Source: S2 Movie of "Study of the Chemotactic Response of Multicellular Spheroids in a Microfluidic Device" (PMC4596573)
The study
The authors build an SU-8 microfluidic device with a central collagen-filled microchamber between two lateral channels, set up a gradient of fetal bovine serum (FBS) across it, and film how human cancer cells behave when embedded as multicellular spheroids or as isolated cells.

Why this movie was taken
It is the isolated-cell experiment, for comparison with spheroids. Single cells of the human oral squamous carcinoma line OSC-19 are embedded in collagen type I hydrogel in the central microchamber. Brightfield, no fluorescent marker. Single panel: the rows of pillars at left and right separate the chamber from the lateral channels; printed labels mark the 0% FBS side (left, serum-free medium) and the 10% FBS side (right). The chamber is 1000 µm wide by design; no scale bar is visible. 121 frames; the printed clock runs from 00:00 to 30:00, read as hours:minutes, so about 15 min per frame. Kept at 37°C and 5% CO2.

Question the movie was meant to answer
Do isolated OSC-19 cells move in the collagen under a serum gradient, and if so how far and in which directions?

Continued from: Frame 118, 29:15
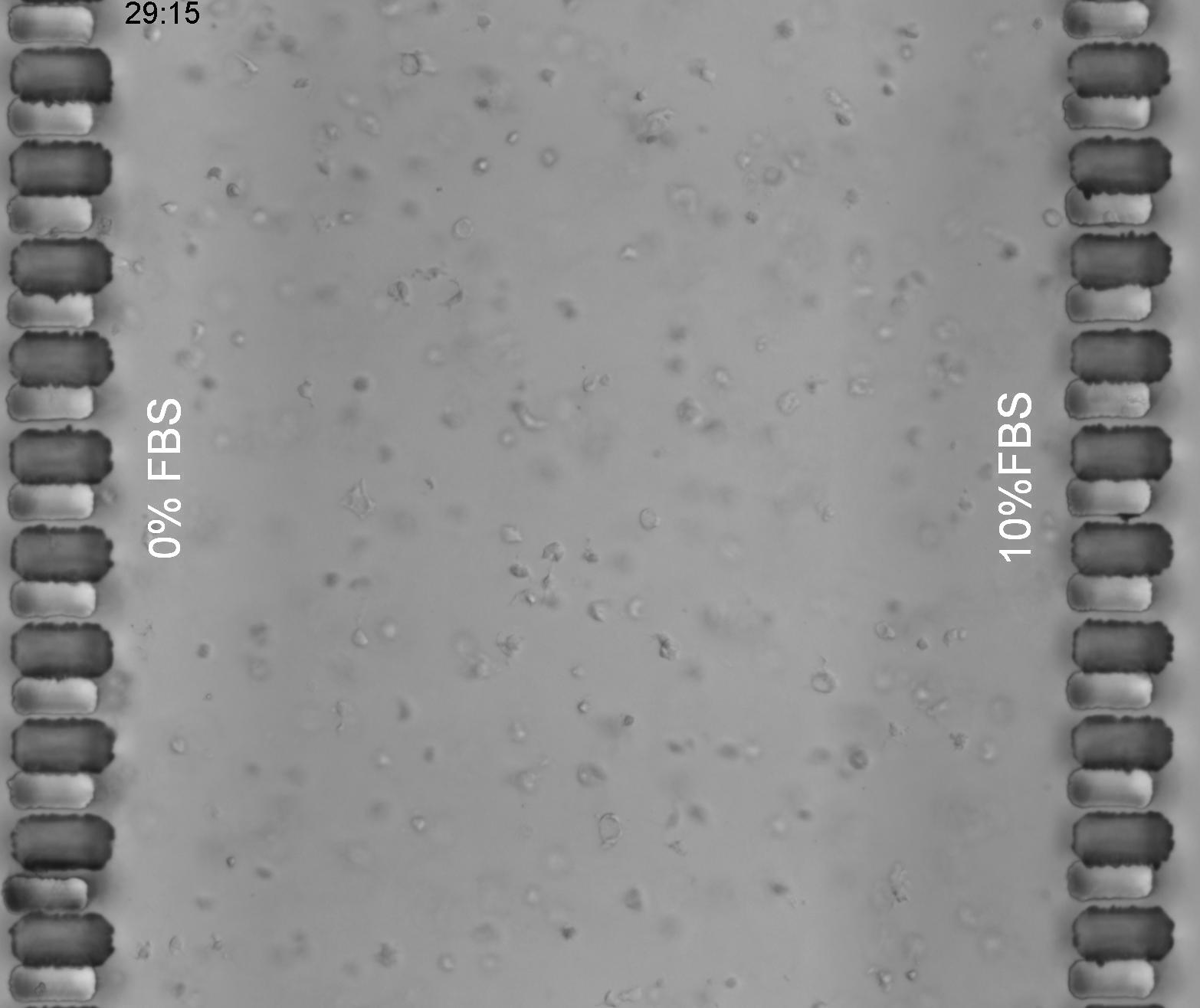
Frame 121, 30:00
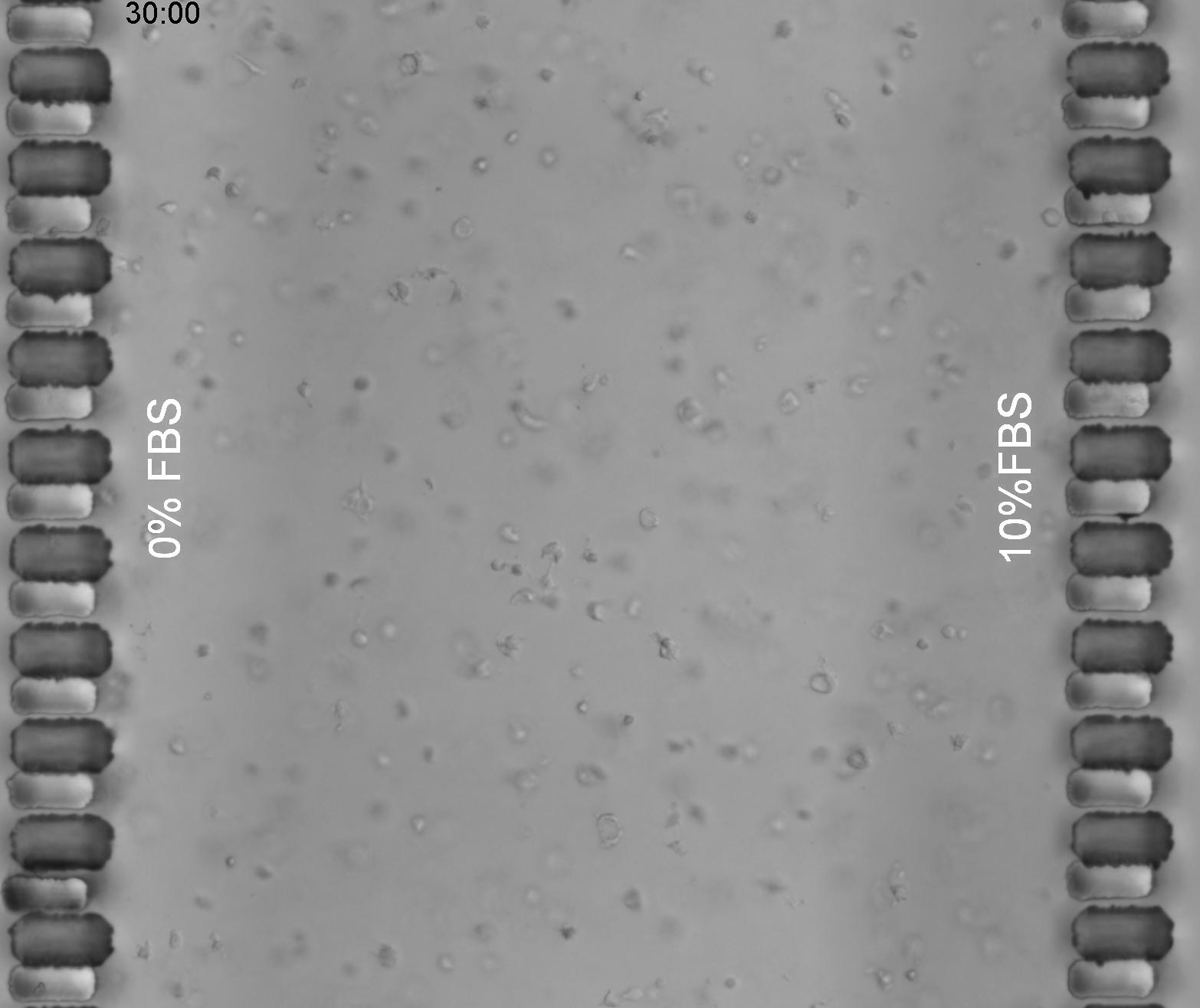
The OSC-19 cells end the 30 hours as they have spent most of them, reshaping against collagen without leaving their places. In the mid-chamber cluster, the body that rounded after 28:30 is a smooth oval until 29:30, buds at 29:45, and by 30:00 is two lobes about 20 µm apart joined by a thin thread. Its preceding hour of rounding makes a division plausible, like the one at 19:45, but the second lobe looks smaller and paler, so a large bleb or fragmentation is also possible and the movie stops too soon to tell. The star-shaped cell or clump in the serum-free half shortens its side arms but keeps its longest one, while the nearby arch persists but thins.

The former crescent cell on the serum side stays round for an hour without daughters, so neither sustained contraction nor mitosis is excluded. The pale remnant of the collapsed serum-side cell does not change, as expected of a dead cell.

Neighbours keep their spacing at both ends of the gradient. Isolated cells thus show protrusion and contraction but no visible chemotaxis, probably because adhesions turn over before polarity persists; depth-directed movements could be missed.

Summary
Isolated OSC-19 cells behave here as contractile cells that grip collagen but rarely carry their bodies through it. Probably actin protrusions form short-lived integrin contacts, and cortical actomyosin tension rounds the cell again when these release. In the first 45 minutes angular and tailed cells round up at both ends of the gradient, although a focus shift exaggerates this. One serum-side cell steps about 10 µm toward serum (03:30–04:30) and gives it back by 05:00. From about 08:00 to 12:00 more cells become angular, arched, spindle or star-shaped throughout the chamber, and by 14:00–15:30 several of these shapes are lost. Cell fates then diverge. One cell rounds at 17:15 and divides at 19:45. Others collapse into small dense bodies (from about 10:45; a serum-side cell by 18:30, a lower-middle cluster at 19:30), and several of these abruptly lose contrast hours later (about 24:00–27:45), which fits death. Without markers, adhesion, tension and death are inferred from outline and contrast.

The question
The movie answers largely: isolated cells do not migrate detectably. Following 188 cells and clumps from 01:30 to 30:00, relative to the pillars, gives a median net shift of about 4 µm, with nine in ten under about 11 µm, mostly within the range that reshaping alone could produce. The mean shift along the gradient is under 1.5 µm and, if anything, away from 10% FBS; cells nearest serum are no different. Breast cancer cells in collagen microtissues move 3–6 µm per hour (PMC6190366), so these cells are nearly stationary by comparison. In the companion movie of an OSC-19 spheroid, a strand of cells lengthens obliquely toward serum by roughly 100 µm in 11 hours, so this line can advance in collagen under a labelled gradient of the same kind. Depth movement, the actual gradient and a uniform-serum control are missing, so lack of chemotaxis cannot be separated from generally poor motility.

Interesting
First, division without travel. A cell stays spherical for about two and a half hours and splits, and a second may be splitting at 30:00. Confidence is high for the first, low to moderate for the second; a histone reporter and longer filming would settle it.

Second, probable death in stages. Dense bodies on both sides persist for hours, then fade within one or two frames at different times, while neighbours stay sharp. In quantitative phase imaging of other cells, a steep loss of cell mass marks membrane rupture late in apoptosis (PMC6994697). Confidence is moderate; propidium iodide with a caspase reporter would test it, as would asking whether serum or neighbours protect cells.

Third, a pair in the lower middle, distinct at 00:00, stretches at 01:30, separates by 11:15, rejoins by 15:30, and shares one oval outline from about 18:00 that becomes a large ring by 30:00. The cells may have compacted like a tiny spheroid, or one may have engulfed the other or died beneath it. Confidence is high that one outline replaces two, low on cause; nuclear and E-cadherin labels with confocal stacks would tell.

Fourth, cells far from serum spread and contract too, without translocating. Collagen contact may suffice for this activity, with traction too brief or the pores too tight for travel, and isolation itself may be the deficit since spheroid strands advance. Confidence is moderate; serum-free chambers, β1-integrin blocking, myosin inhibition and gels of different pore size would test it.

